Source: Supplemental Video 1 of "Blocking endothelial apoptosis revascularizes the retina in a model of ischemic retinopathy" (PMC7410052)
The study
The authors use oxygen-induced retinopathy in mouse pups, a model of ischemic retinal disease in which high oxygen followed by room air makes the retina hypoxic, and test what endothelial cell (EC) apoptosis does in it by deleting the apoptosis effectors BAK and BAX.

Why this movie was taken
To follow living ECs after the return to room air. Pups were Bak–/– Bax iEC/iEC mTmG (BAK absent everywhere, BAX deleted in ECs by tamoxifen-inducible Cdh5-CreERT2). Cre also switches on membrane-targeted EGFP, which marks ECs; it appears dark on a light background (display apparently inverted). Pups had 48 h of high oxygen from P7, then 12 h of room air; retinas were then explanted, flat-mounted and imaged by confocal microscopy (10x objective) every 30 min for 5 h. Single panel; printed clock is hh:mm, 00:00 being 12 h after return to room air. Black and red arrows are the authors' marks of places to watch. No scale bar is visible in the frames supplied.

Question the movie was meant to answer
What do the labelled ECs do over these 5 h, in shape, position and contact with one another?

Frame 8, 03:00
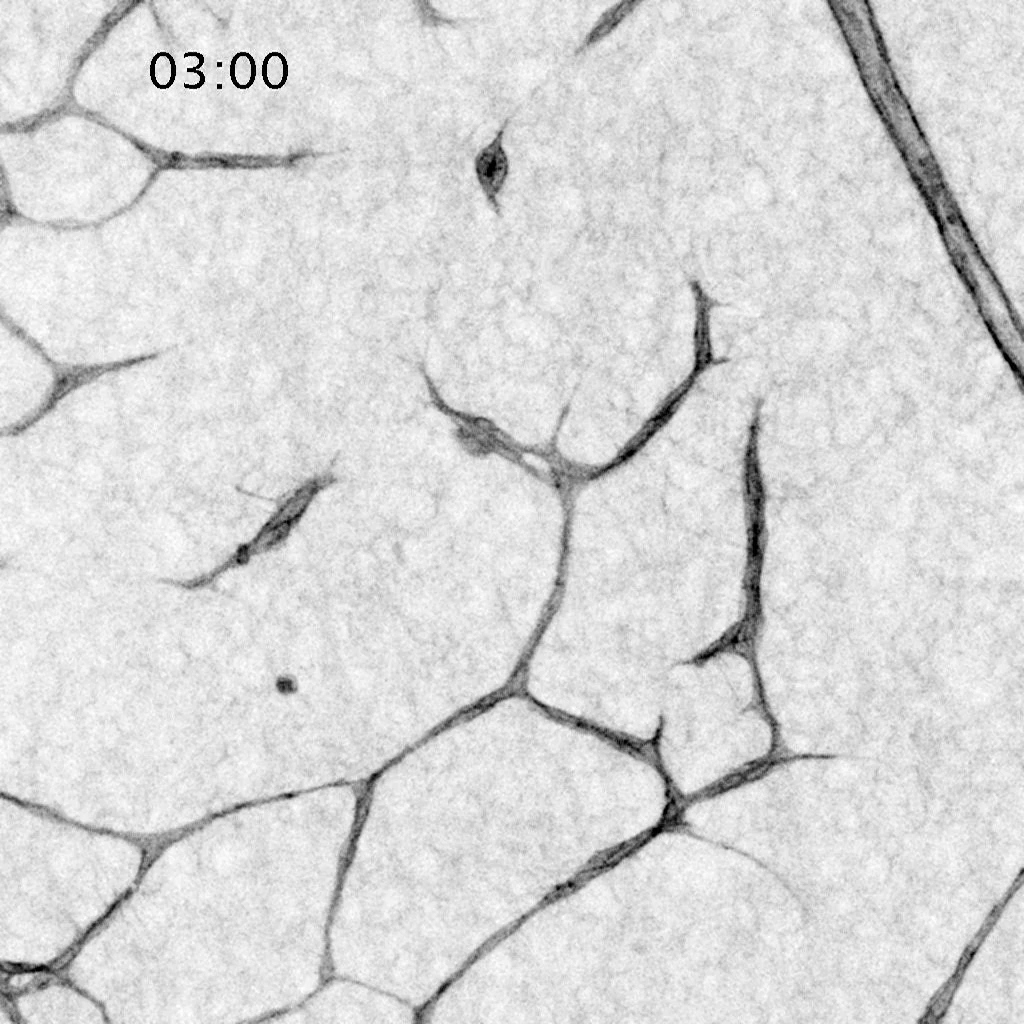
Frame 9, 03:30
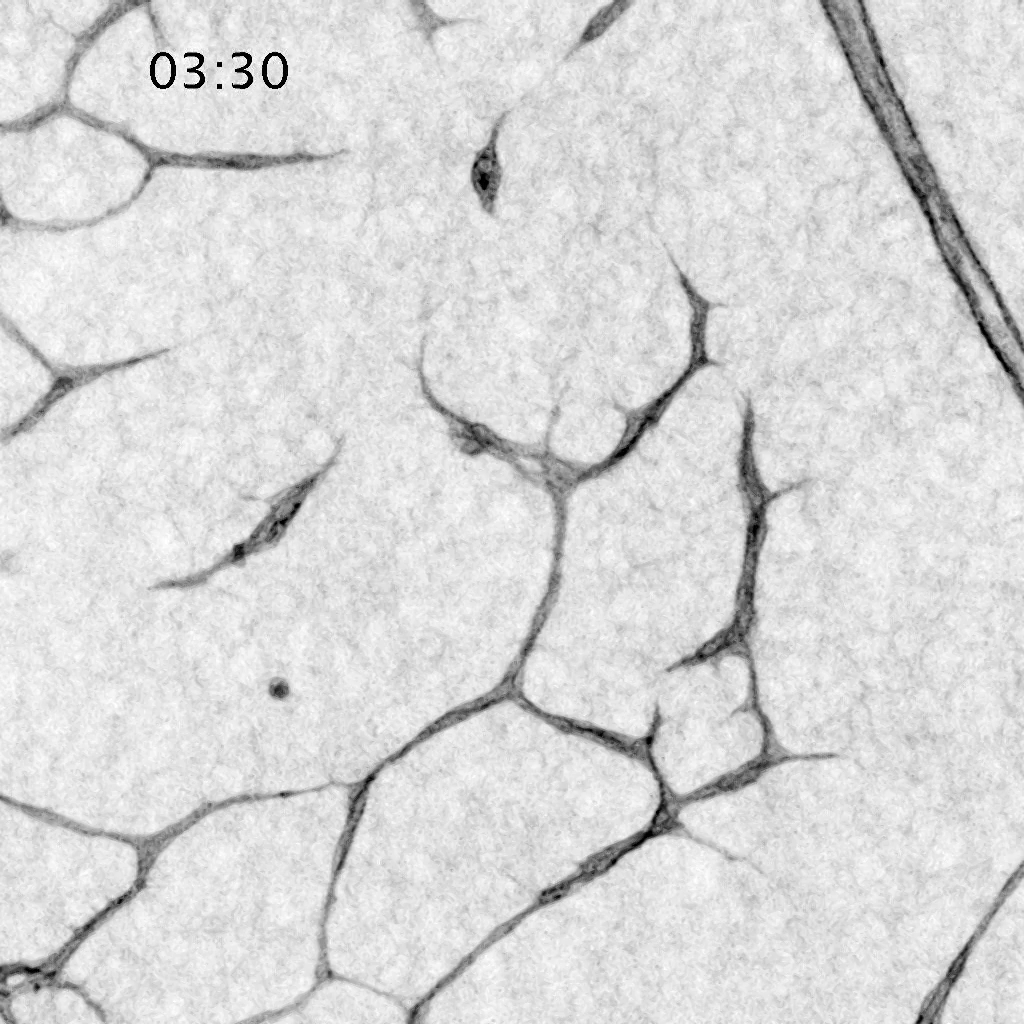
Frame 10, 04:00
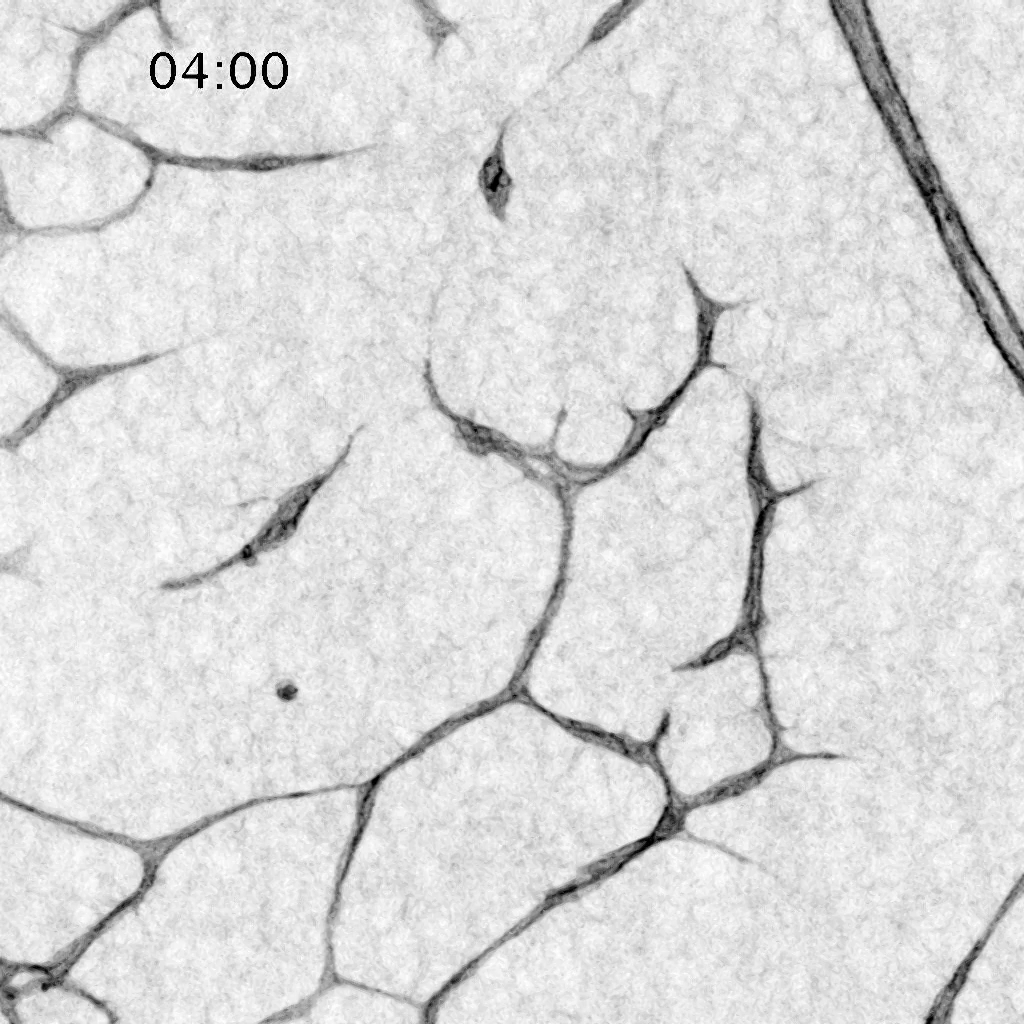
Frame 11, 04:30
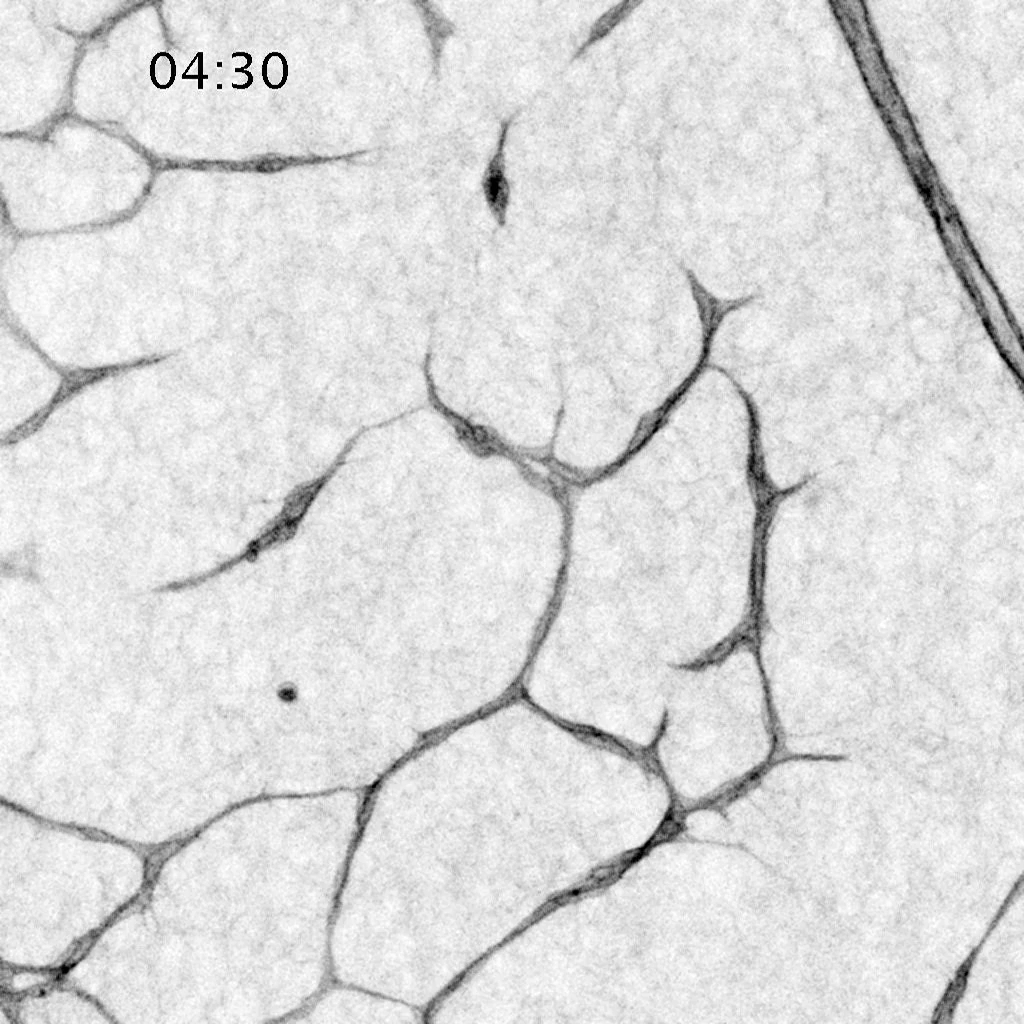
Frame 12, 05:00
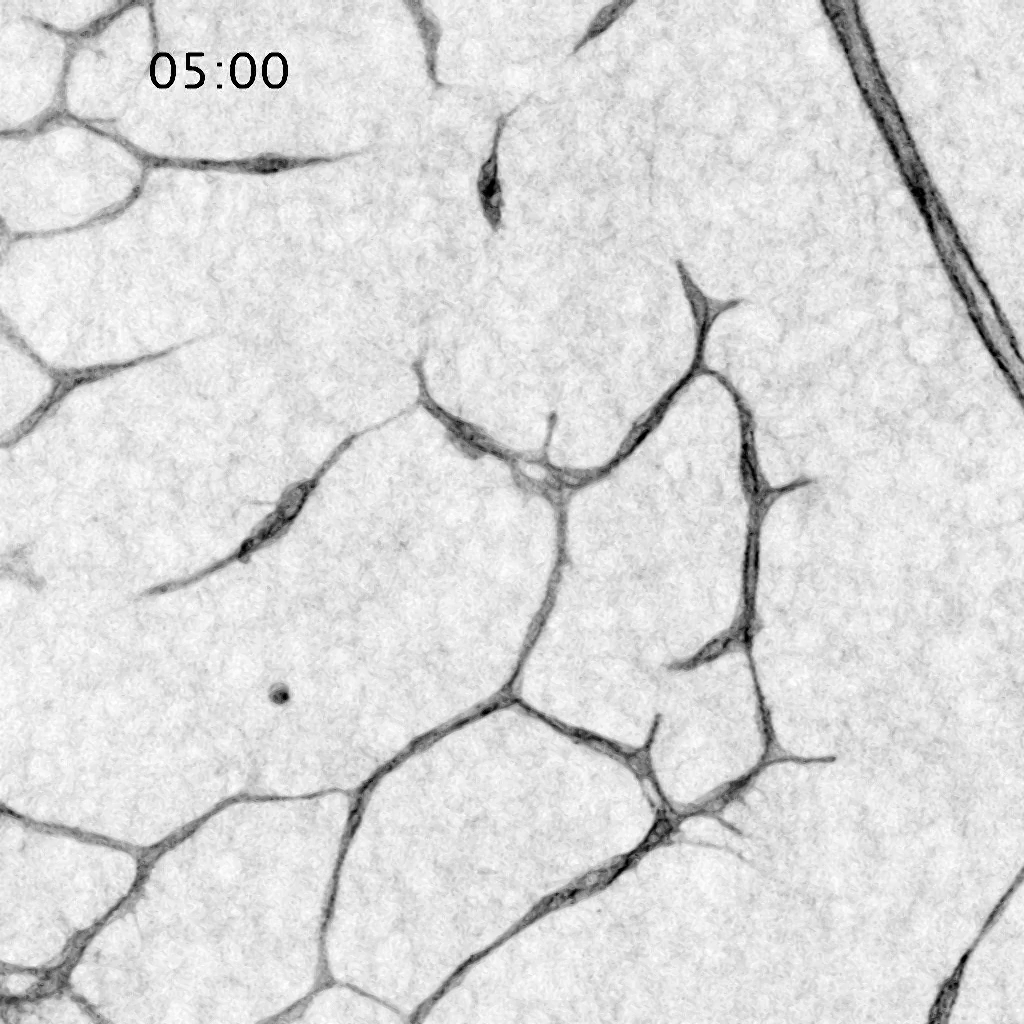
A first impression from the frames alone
Stranded EC or EC group links to the network by reaching, not by travelling, and the thread then straightens. Seen: the spindle body stays near its place relative to drifting neighbours while both end processes lengthen. A faint process is present on the arm at 04:00, a bowed thread spans the gap at 04:30 and it is straighter at 05:00. Inference: both sides may build the link, and the straightening may mean tension has developed along it. An anchored opposite process could resist this pull. This would make reconnection a stretch-and-tether process in which migration comes later or not at all.

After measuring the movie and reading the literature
Stranded vessel cell reconnects mainly by reaching
In the one case measured fully, a stranded blood-vessel cell or cell group rejoined its neighbour mainly by growing thin arms from both ends while its body crept only slightly, and the new bridge was straighter half an hour after it first appeared; whether it is under tension was not tested.

Untested first: tension, ownership of the thread, junction formation, rear-end anchoring and dependence on genotype. The movies offer no cutting, mosaic label, junction marker or apoptosis-competent control.

The question is whether a stranded endothelial cell or group rejoins its network by moving or by reaching. In the one event measured fully, it mostly reaches. After correcting for a retina that shifts unevenly, the thick core creeps 5-17 px (depending on the mask) towards the neighbouring arm in the four hours before contact, with noise near 5 px. In the last 90 minutes the front tip advances 61 px, after an initial retraction, and the rear process grows the opposite way. From 04:00 to 05:00 the core moves a further 4-8 px towards the arm, at the edge of noise, so a small pull cannot be excluded. 'Near its place' is fair; 'migration not at all' is too strong.

The link is real and continuous at 04:30 and 05:00. Its bow falls from 14.5 +/- 1.7 to 6.8 +/- 1.8 px, beyond endpoint picking. The bend at 04:30 lies where the spindle tip was at 04:00, and the thin part beyond is already nearly straight, which suggests a process meeting something at an angle. The arm may have contributed: an edge ridge exceeds the background 95th percentile in five of five frames from 02:00 to 04:00, but the background maximum in only three, not including 04:00.

Straightening rests on one interval of one link. Tension and simple smoothing of a corner would look the same. The other links could not be measured before and after; cluster 2 of Video 2 looks curved at 05:00.

Elongation followed by a thin link is seen in both other movies. The 'not by travelling' part does not generalise: Video 2 cluster 2 moved about 27 px towards its target before linking, two other isolated cells moved 22 and 34 px, and Video 3 cluster 3 stepped 12 px at linking, by 02:00, before tracking failed.

The authors report this event: Figure 3G cluster 1 is this cell, without the 04:30 frame, described as tip-cell-like and migratory. They do not, in what I read, measure tip against body or discuss thread shape or tension. First contact by tip-cell filopodia is established in fish anastomosis, as is its separability from migration. What is left is a quantified single case of a known kind. Faster imaging, mosaic colours and thread ablation would settle ownership and tension.

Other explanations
(1) Tension contributes to straightening (about 40%). For: bow halves beyond picking error; core shifts 4-8 px towards the arm around and after contact; arm looks sharper at the contact at 05:00. Against: one interval, one link; core shift is at noise; arm centroid at the contact rows moves at most 8 px, away from the thread, while the shaft thickens. No force test.
(2) Corner smoothing by growth and thickening without tension (about 45%). For: the thick spindle process occupies the path up to the bend, and the bend is at the earlier tip. Not separable from (1).
(3) Spindle makes the whole thread, arm passive (about 40%). For: the clear process at 04:00 is the spindle's; the arm signal at 04:00 is below the background maximum. Against: arm ridge above p95 in frames 6-10.
(4) Recanalising an empty basement-membrane sleeve (about 25%). The paper argues this for some cases; no collagen IV here.
(5) Body migration as main driver of this link (about 10%). Against: tip advance is several times the creep. It may matter more in Video 2 cluster 2.
(6) Drift, focus or projection artefact: under 5% for the link, about 20% for the amount of straightening (2-D view, two time points).

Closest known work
Nearest: PMC7410052 (source, opened) reports this very event as tip-cell-like reconnection; left as new are only the numbers (tip against body) and the one-interval straightening.
PMC8380458 (opened, passages): fish anastomosis, first contact through tip-cell filopodia of neighbouring sprouts. Same: contact by filopodia. Differs: connected sprouts.
PMC7387577 (review, opened, passages): filopodia dispensable for EC migration but essential for tip-cell anastomosis. Same: reaching and travelling separable. Differs: development, not stranded cells.
PMC5493593 (opened, passages): ruptured fish vessels whose ECs extend and reconnect beside macrophages; cites Liu et al. 2016 for macrophage traction pulling EC ends together. Differs: macrophages.
PMC3655287 and PMC3493275 (not opened, abstract openings only): disconnected endothelial 'vascular islands' in rat mesentery.

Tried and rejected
Global drift correction alone (tissue strain differs by up to 25 px). Front-tip endpoints at frames 11-12 (leak into the arm). Whole-object centroid as sole body measure (growth at both ends can hide creep; core depends on mask size, so all radii are given). Video 3 cluster 3 tracking jumps to another object at frame 7. Video 2 cluster 4 path at frame 11 follows a wrong route (tortuosity 1.33), so no before/after value; its 05:00 bow of 6.7 px equals the Video 1 link at 05:00 and so is not evidence against straightening, as my first draft implied. Vessel corners at contacts as a tension sign: a corner facing the cell is there before the link is solid. Gap paths at frames 8-10 meander and prove no pre-existing thread.

